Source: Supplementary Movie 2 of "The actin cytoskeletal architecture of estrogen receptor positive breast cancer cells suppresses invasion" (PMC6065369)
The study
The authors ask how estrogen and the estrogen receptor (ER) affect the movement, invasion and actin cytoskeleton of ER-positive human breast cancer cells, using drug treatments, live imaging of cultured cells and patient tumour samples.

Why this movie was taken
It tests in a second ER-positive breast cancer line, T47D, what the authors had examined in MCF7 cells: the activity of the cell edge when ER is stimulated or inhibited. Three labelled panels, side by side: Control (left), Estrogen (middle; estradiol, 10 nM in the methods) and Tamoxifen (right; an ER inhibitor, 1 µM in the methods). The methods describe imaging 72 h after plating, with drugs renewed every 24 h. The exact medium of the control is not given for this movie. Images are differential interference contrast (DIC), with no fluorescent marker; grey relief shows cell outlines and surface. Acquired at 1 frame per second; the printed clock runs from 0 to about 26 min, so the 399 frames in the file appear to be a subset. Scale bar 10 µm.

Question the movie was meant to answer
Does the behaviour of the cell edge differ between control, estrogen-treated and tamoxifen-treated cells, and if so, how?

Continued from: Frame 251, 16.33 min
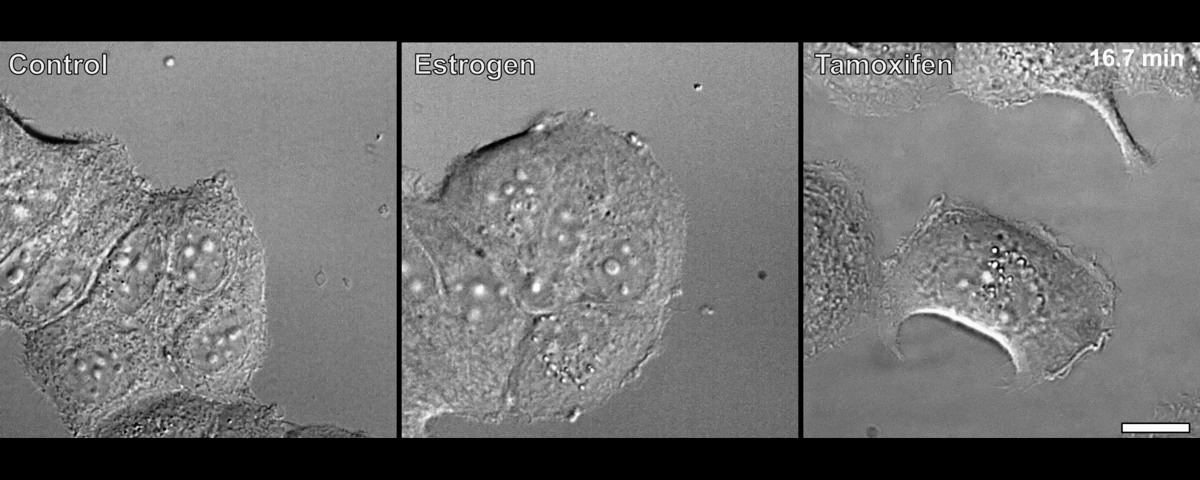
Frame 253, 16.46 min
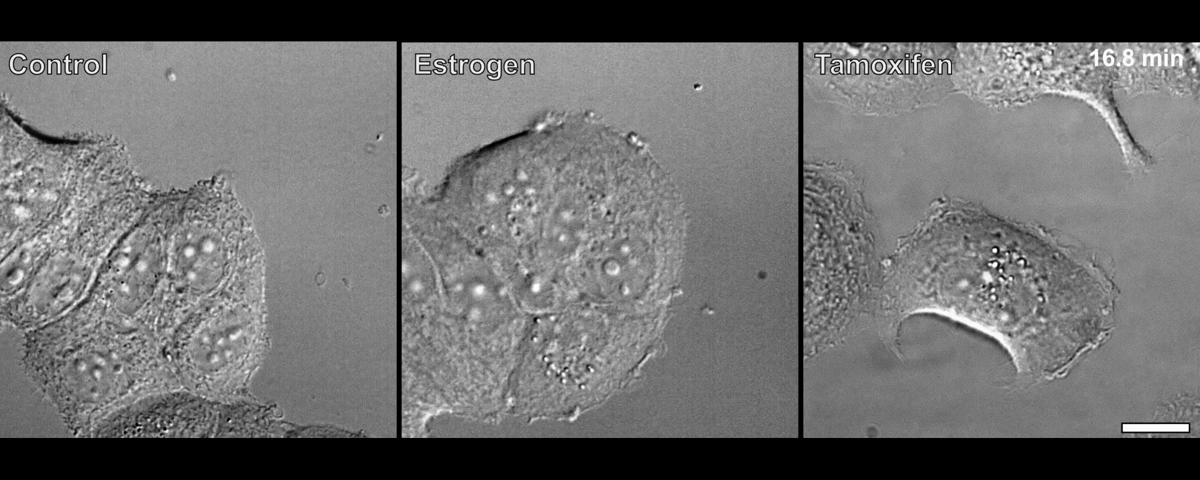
The tamoxifen-treated central cell begins to collapse the ruffle on the lower side of its tip. Over these eight seconds the stretch nearest the tip flattens from a bright, kinked ridge to a thin line, while the rest stays continuous but loses relief; the fold stays close to the margin rather than sweeping far inward. The lifted membrane is probably settling back onto the cell as its actin is disassembled or pulled down, though a fold tilting in place would also lose DIC contrast. The ruffle rose about half a minute earlier, so one fold here rises and starts to fail in under a minute. The upper rim keeps its fine scalloping, and the concave edge and the other cell's foot show no measurable movement in so short a time.

The estrogen-treated arc holds its position: its finely serrated rim and the small bright bodies on its shoulder do not shift, and the low folds further down change only slightly. The control corner keeps its spiky fold. Neither group shows a collapse like tamoxifen's, but eight seconds adds little to the comparison.

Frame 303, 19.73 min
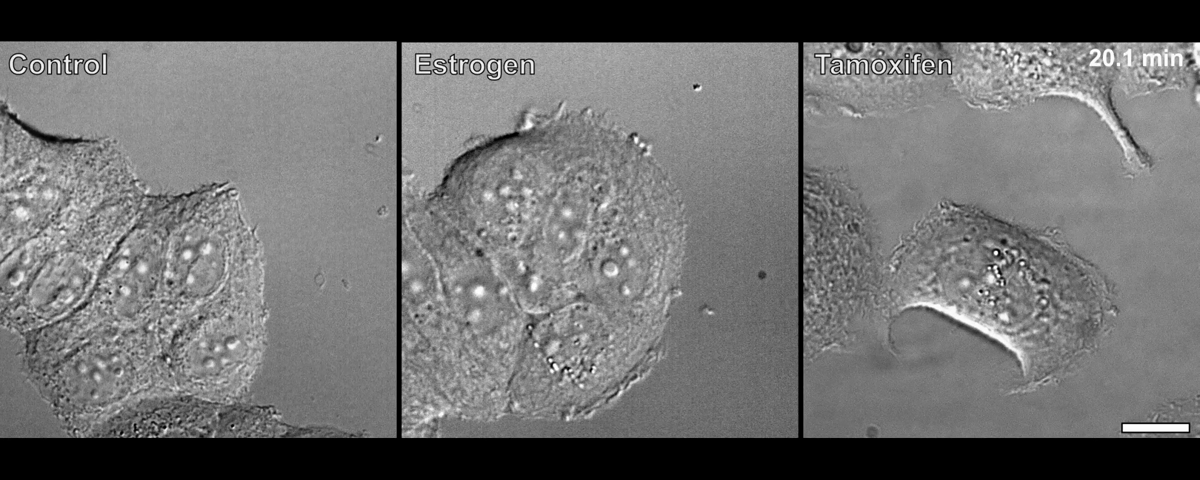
The estrogen-treated group becomes its most active so far, and tamoxifen's folds no longer look clearly the longest, as I said earlier. By the movie's clock, a flap 2-3 µm tall stands up along the thick margin at 17.9 min and has collapsed half a minute later; a smaller one follows at 19.0 min. Where that margin meets the arc, short spiky folds rise at 19.0 and 20.1 min. Low folds on the lower arc join into a wavy ridge perhaps 15 µm long by 19.0 min, then flatten. The arc gains less than a micrometre, so branched actin here also probably pushes out membrane that fails to attach.

The tamoxifen-treated central cell follows its collapsed ruffle with faint sheets around the tip, a ridge along its upper edge at 19.0 min and a bright fold at the lower corner of the tip by 19.6 min. Its concave edge stretches further, to about 24-25 µm, as its far end moves outward with that corner, while its middle slows to a halt. From about 18 min a cell at the top of the field starts ruffling along its free margin. Control cells mainly rework one free corner into a sharper fold. Estrogen therefore doesn't abolish ruffling, and any treatment difference must be one of extent or frequency.

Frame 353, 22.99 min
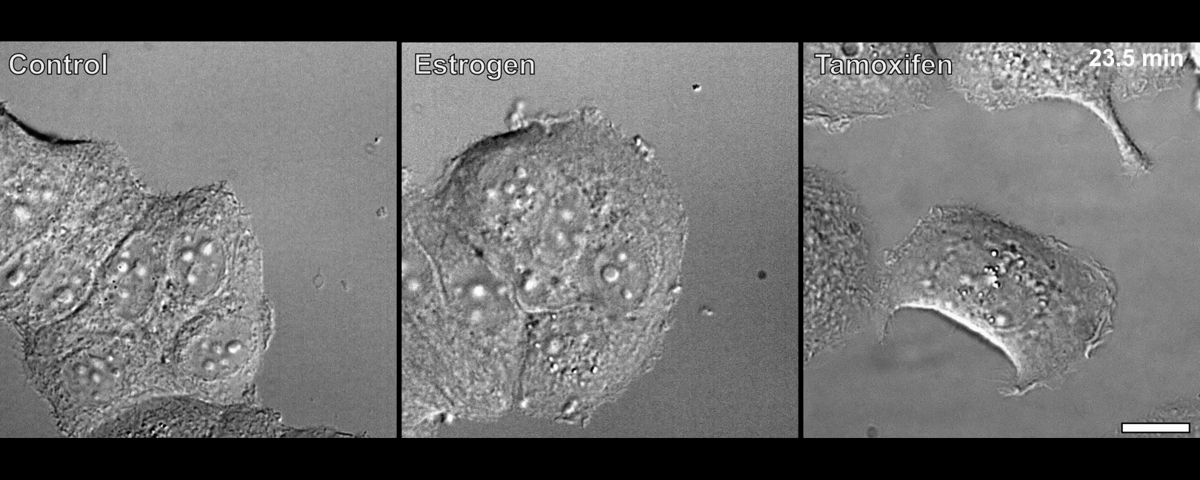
The estrogen-treated group keeps cycling through folds where its thick margin meets the arc, while that margin itself seems to be loosening. By the movie's clock, the spiky folds there lie down by 21.3 min, a thin strip lifts by 22.3 min, crumples by 22.9 min, and leaves an upright knob about 3 µm tall at 23.5 min. Small dark spots appear inside the cell just behind the crumpled fold from about 23 min, perhaps pockets closing beneath it. The sharp, steep margin meanwhile becomes a broader slope, as if contractile tension were relaxing, though focus drift could soften it too. The lower arc's ridge subsides into smaller folds.

The tamoxifen-treated central cell has a quieter upper margin, mostly a low fringe, but it keeps folding the lower side of its tip: ridges stand there at 20.7-21.8 min and again by 22.9 min, curling by 23.5 min. The middle of its concave edge has stopped retracting, while the horn near the neighbour shortens by 2-3 µm, so that attachment is probably giving way. The cell at the top of the field ruffles persistently and spreads its margin by a micrometre or two.

Control cells lose their corner fold and build a small fringed lobe lower on the free side. Tamoxifen no longer stands clearly above estrogen here.

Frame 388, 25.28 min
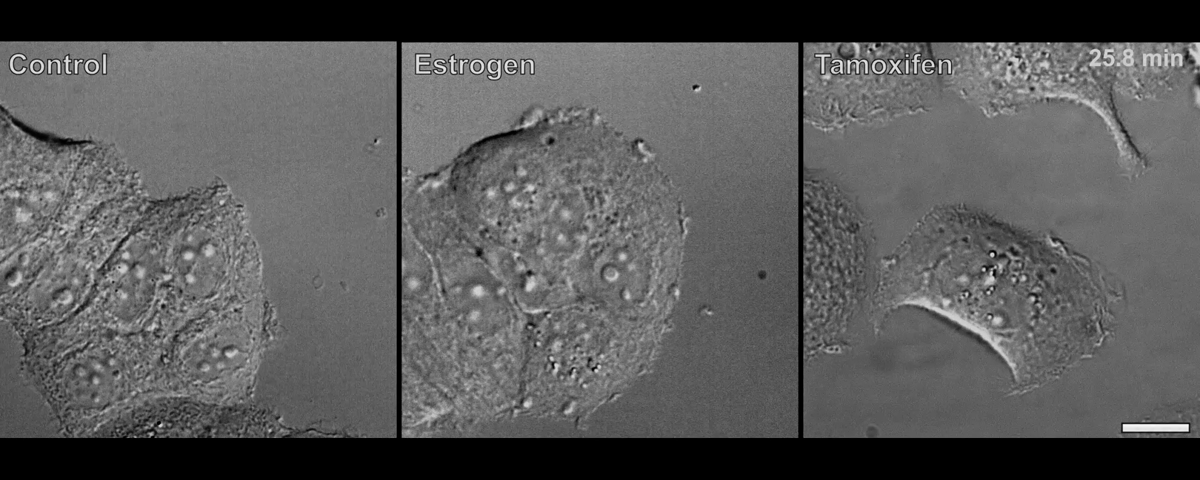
The tamoxifen-treated central cell completes another protrusion-and-fold cycle at its tip. By the movie's clock, the tip ridge lengthens along the upper side by 24.3 min and runs around much of the tip by 24.7 min. It then breaks up, and a faint fringed sheet extends beyond it by 25.4-25.8 min. Branched actin is probably building a new lamellipodium outside the failed fold, while the concave edge holds its position.

The estrogen-treated group probably internalizes membrane beneath its ruffle. The dark spots behind the crumpled fold enclose a bright bead at 23.7-23.9 min and by 24.0 min have merged into a single round body about 2 µm wide, which stays just inside the margin. This sequence fits a macropinosome better than debris. Nearby, a strip lifted at 24.3 min curls and collapses, and the margin is sharply defined again by 25 min, so the loosening I suggested wasn't sustained. Short folds come and go on the arc.

Control cells briefly fold one corner and keep ruffling the lobe on their lower free side, which has pushed out by 2-3 µm. The final dimming is a fade-out. Over the movie, the largest share of edge is in motion in tamoxifen, slightly less in control, and least in estrogen until its late rise. With so few, unequally crowded cells this remains suggestive.

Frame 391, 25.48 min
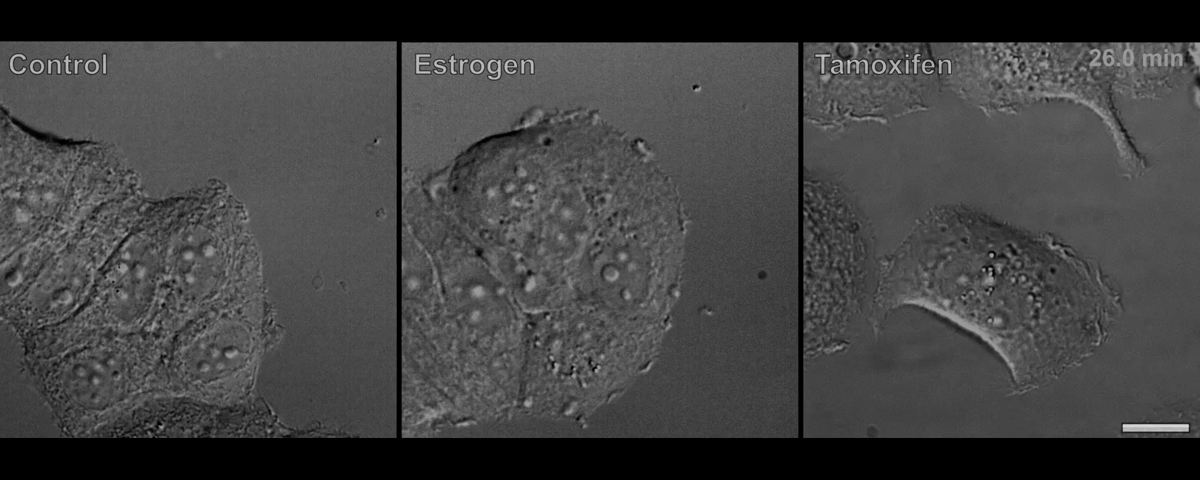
The tamoxifen-treated cells are still remodelling their edges as the movie ends, though only at small scale in these last 12 seconds. On the lower margin of the cell adjacent to the central one, away from the upper corner that ruffled earlier, a fold about 3-4 µm long changes from a double-pitted loop to a slender lens and then tilts. It is probably a ruffle folding over or curling in place, and it shows a new site of activity on this cell. Around the central cell's tip, the thin sheet outside the failed ridge persists and its rim seems to gather small folds, so the new protrusion may already be lifting. The concave edge and the other cell's foot don't visibly move.

The control cells slightly reshape the tip of one free corner. The estrogen-treated arc sharpens two short folds on its lower half, while its round body holds its place. The dimming is the fade-out.

The comparison therefore ends much as before: the tamoxifen-treated cells ruffle most widely, yet their ruffling margins gain little ground. DIC cannot show whether ER acts through actin assembly, adhesion or contractility, and crowding remains an alternative explanation.

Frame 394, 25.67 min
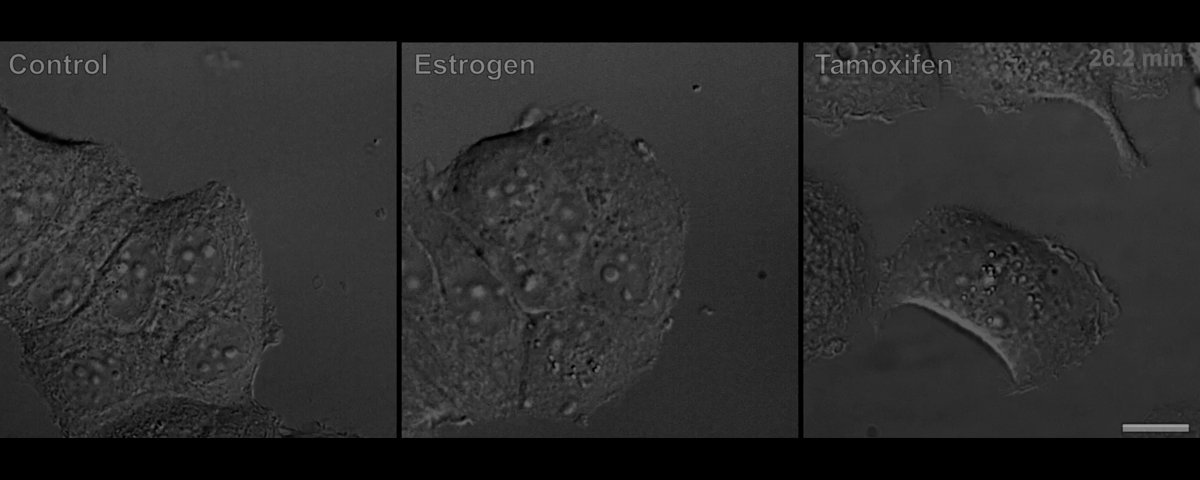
The lower margin of the cell adjacent to the tamoxifen-treated central cell is still reshaping its fold. Over 12 seconds, the slender, tilted ridge roughens and then rounds into a loop about 3 µm across. It had been a loop shortly before, so the membrane is probably a loose ruffle curling and uncurling in place as its actin turns over, and hasn't simply folded over. A cup closing toward a macropinosome could look similar, but no sealed vesicle is visible. The central cell's tip keeps its thin sheet, whose rim may be lifting slightly, and its concave edge doesn't move.

The estrogen-treated arc lets a fold 2-3 µm long on its lower part, and another higher up, lose relief. The two between them stay distinct, so the fade-out alone doesn't explain this. The control corner's small fold also seems to flatten. Small ruffles therefore turn over in every group, and the overall comparison doesn't change.

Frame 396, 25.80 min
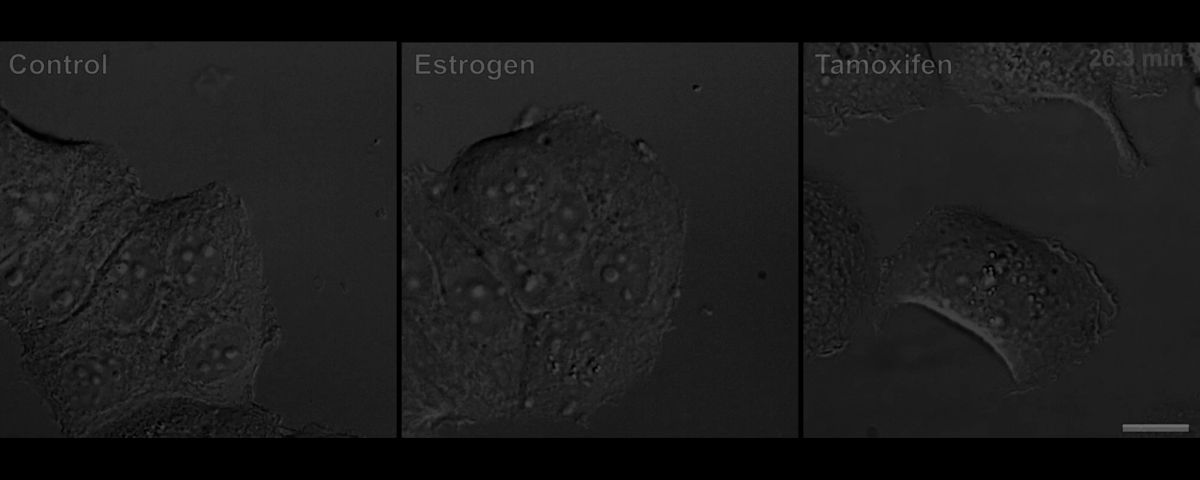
The adjacent cell in the tamoxifen group flattens its lower-margin fold again. Over eight seconds, the rounded loop, about 3 µm across, tilts and then narrows into a slender lens along the margin. The fold has therefore gone from loop to lens twice in about half a minute, as expected of a loose ruffle curling and uncurling while its actin probably turns over. A macropinocytic cup looks less likely, since no sealed vesicle is left behind it. The central cell keeps the raised rim around its tip almost unchanged, and its concave edge and the other cell's foot don't visibly move.

The estrogen-treated arc collapses one of the two structures that had stayed distinct: its curled outline opens and shrinks to a small spike. The bright body just above persists, so the fade-out alone cannot explain the loss; that body has sat on the margin throughout and is a steady feature of the edge, not a new ruffle. The control corner shows no clear change beyond dimming. Both treated groups thus still turn over micrometre-sized ruffles within seconds, without advancing, which leaves the comparison as it was.

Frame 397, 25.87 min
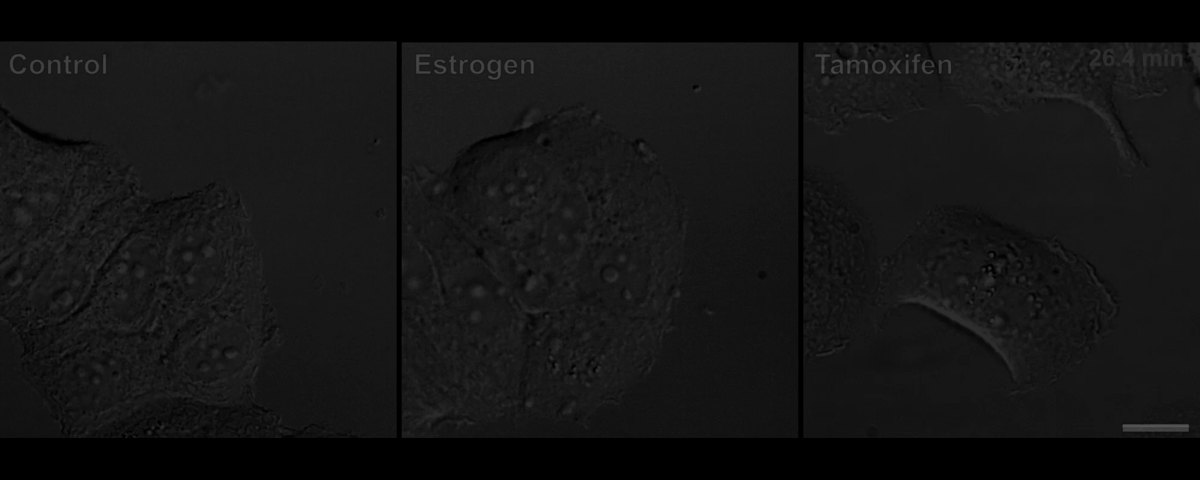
The cells do not complete a protrusion or collapse in these four seconds, and most of the visible change is the fade-out. The adjacent tamoxifen-treated cell keeps the fold on its lower margin. The slender lens now looks more like a thin, nearly straight ridge with a shorter fold beside it, so the loose membrane may be flattening further. It does not round back into a loop or move inward, and the loss of contrast makes so small a shape change uncertain.

The central cell holds its concave edge, probably still under tension between adhesions, and keeps the raised rim around its tip. The other cell's foot, and the control and estrogen-treated margins, keep their positions. This tells us only that the ruffles can outlast a few seconds; it neither strengthens nor weakens the tentative comparison between treatments.

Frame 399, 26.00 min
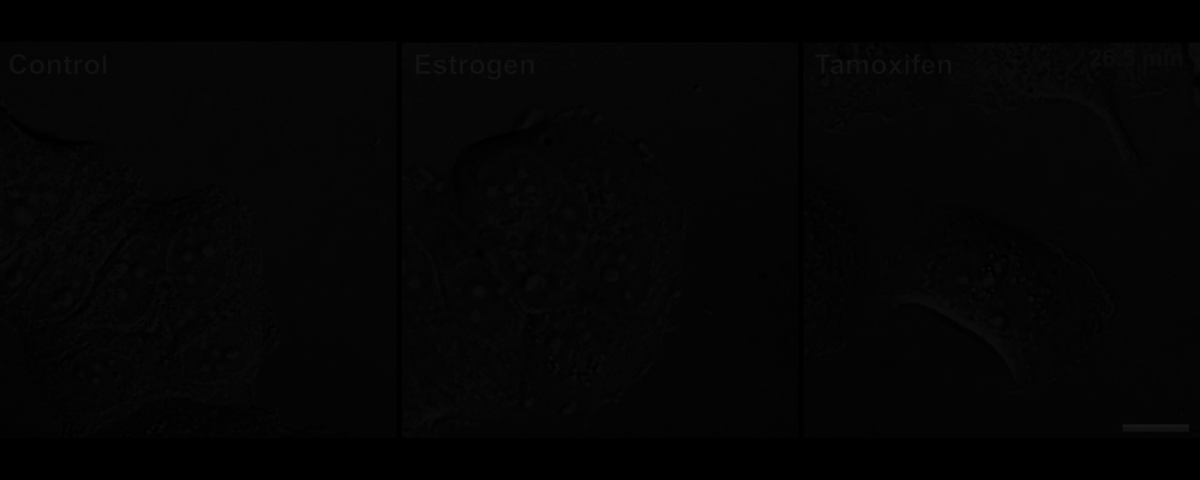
No group completes a protrusion or collapse in these last eight seconds, and nearly all the visible change is the fade-out. The tamoxifen-treated central cell keeps its raised rim around the tip, while its concave edge and the other cell's splayed foot hold their places. The adjacent cell still carries a low ridge with smaller bumps beside it on its lower margin. That ruffle hasn't clearly rounded up again or moved inward, though too little contrast remains to judge its finer shape. The estrogen-treated arc keeps its small folds and the control corner its outline.

The movie thus ends with edges that fold and refold but gain little ground, probably because actin-driven protrusion isn't matched by lasting adhesion. The largest displacement was a retraction, that of the central tamoxifen-treated cell's concave edge. Tamoxifen-treated cells ruffled along the largest share of their edge, but the few cells and unequal crowding still prevent assigning that difference to ER inhibition.

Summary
At a free T47D edge, branched actin probably pushes out a thin lamellipodium. If adhesion fails, the sheet lifts and sweeps back as a ruffle, while contractile bundles probably hold smooth, steep edges. All three groups ruffled, and their folds travelled mostly inward, as ruffles do. The tamoxifen-treated central cell repeatedly spread, lifted and crumpled sheets at shifting sites: its upper margin until about 12 min on the printed clock, its shoulder at 15.5 min, and the lower side of its tip from about 12.7 min onward. Control cells folded repeatedly at their free corners, and a lower lobe grew from about 19 min. Estrogen-treated cells were mostly quiet along their broad arc and ruffled most from about 17.9 min.

The whole tamoxifen field slides by almost 4 µm: faint texture on the bare substrate moves with it, and only dust on the optics stays fixed. Relative to the substrate, the splayed foot and the adjacent cell's body show no clear displacement. The central cell's concave edge, however, retracts by about 5.5 µm over 20 min, roughly 0.3 µm/min, and lengthens from 14 to 24 µm, which corrects my notes that it stayed put. A cell at the top of the field spreads by only a micrometre or two, after about 18 min.

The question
The movie answers it partly. Measured against image noise, the share of free edge in motion is highest in tamoxifen, slightly lower in control and about half as high in estrogen, although estrogen reaches the control level in the last five minutes. With a fixed contrast threshold, tamoxifen and control are equal. The movie is therefore consistent with estrogen quieting the edge, but it doesn't show that tamoxifen raises activity above control. In the companion MCF7 movie the estrogen-treated edge likewise carries a narrow active band, and the tamoxifen-treated edge broader ruffles. Earlier work on T47D found that estradiol induces ruffles within 15-20 min, fading by 30-60 min [PMC2375059], so a three-day treatment may differ from an acute one. Each condition is one field, the tamoxifen cells are less crowded, and the control medium is unspecified. DIC cannot separate actin assembly, adhesion and contractility. Counting ruffles across many density-matched fields would settle it.

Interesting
Ruffling and advance seem uncoupled: the central tamoxifen-treated cell ruffles for 26 min with little gain at that margin. Adhesion may decide which protrusions become movement. I'm confident of the motion, less of the cause. Imaging paxillin and actin together, then varying matrix density, would test it.

The same cell becomes crescent-shaped as its concave edge retracts, then pauses after about 20 min, when the horn at its end near the neighbour shortens. It could be acquiring a contractile rear, or losing attachment at one end. The retraction is clear, its meaning uncertain. Myosin imaging, blebbistatin or laser cutting of the edge, with longer tracking, would distinguish these.

A round body about 2 µm wide forms behind the estrogen group's collapsing fold. Dark spots gather there from about 23 min and merge by 24.0 min, and the body remains to the end. In macrophages, macropinosomes likewise form at the base of ruffles and round up there [PMC8355319]. A macropinosome is now the likelier reading, with moderate confidence. Fluorescent dextran uptake, with and without EIPA, would test it.

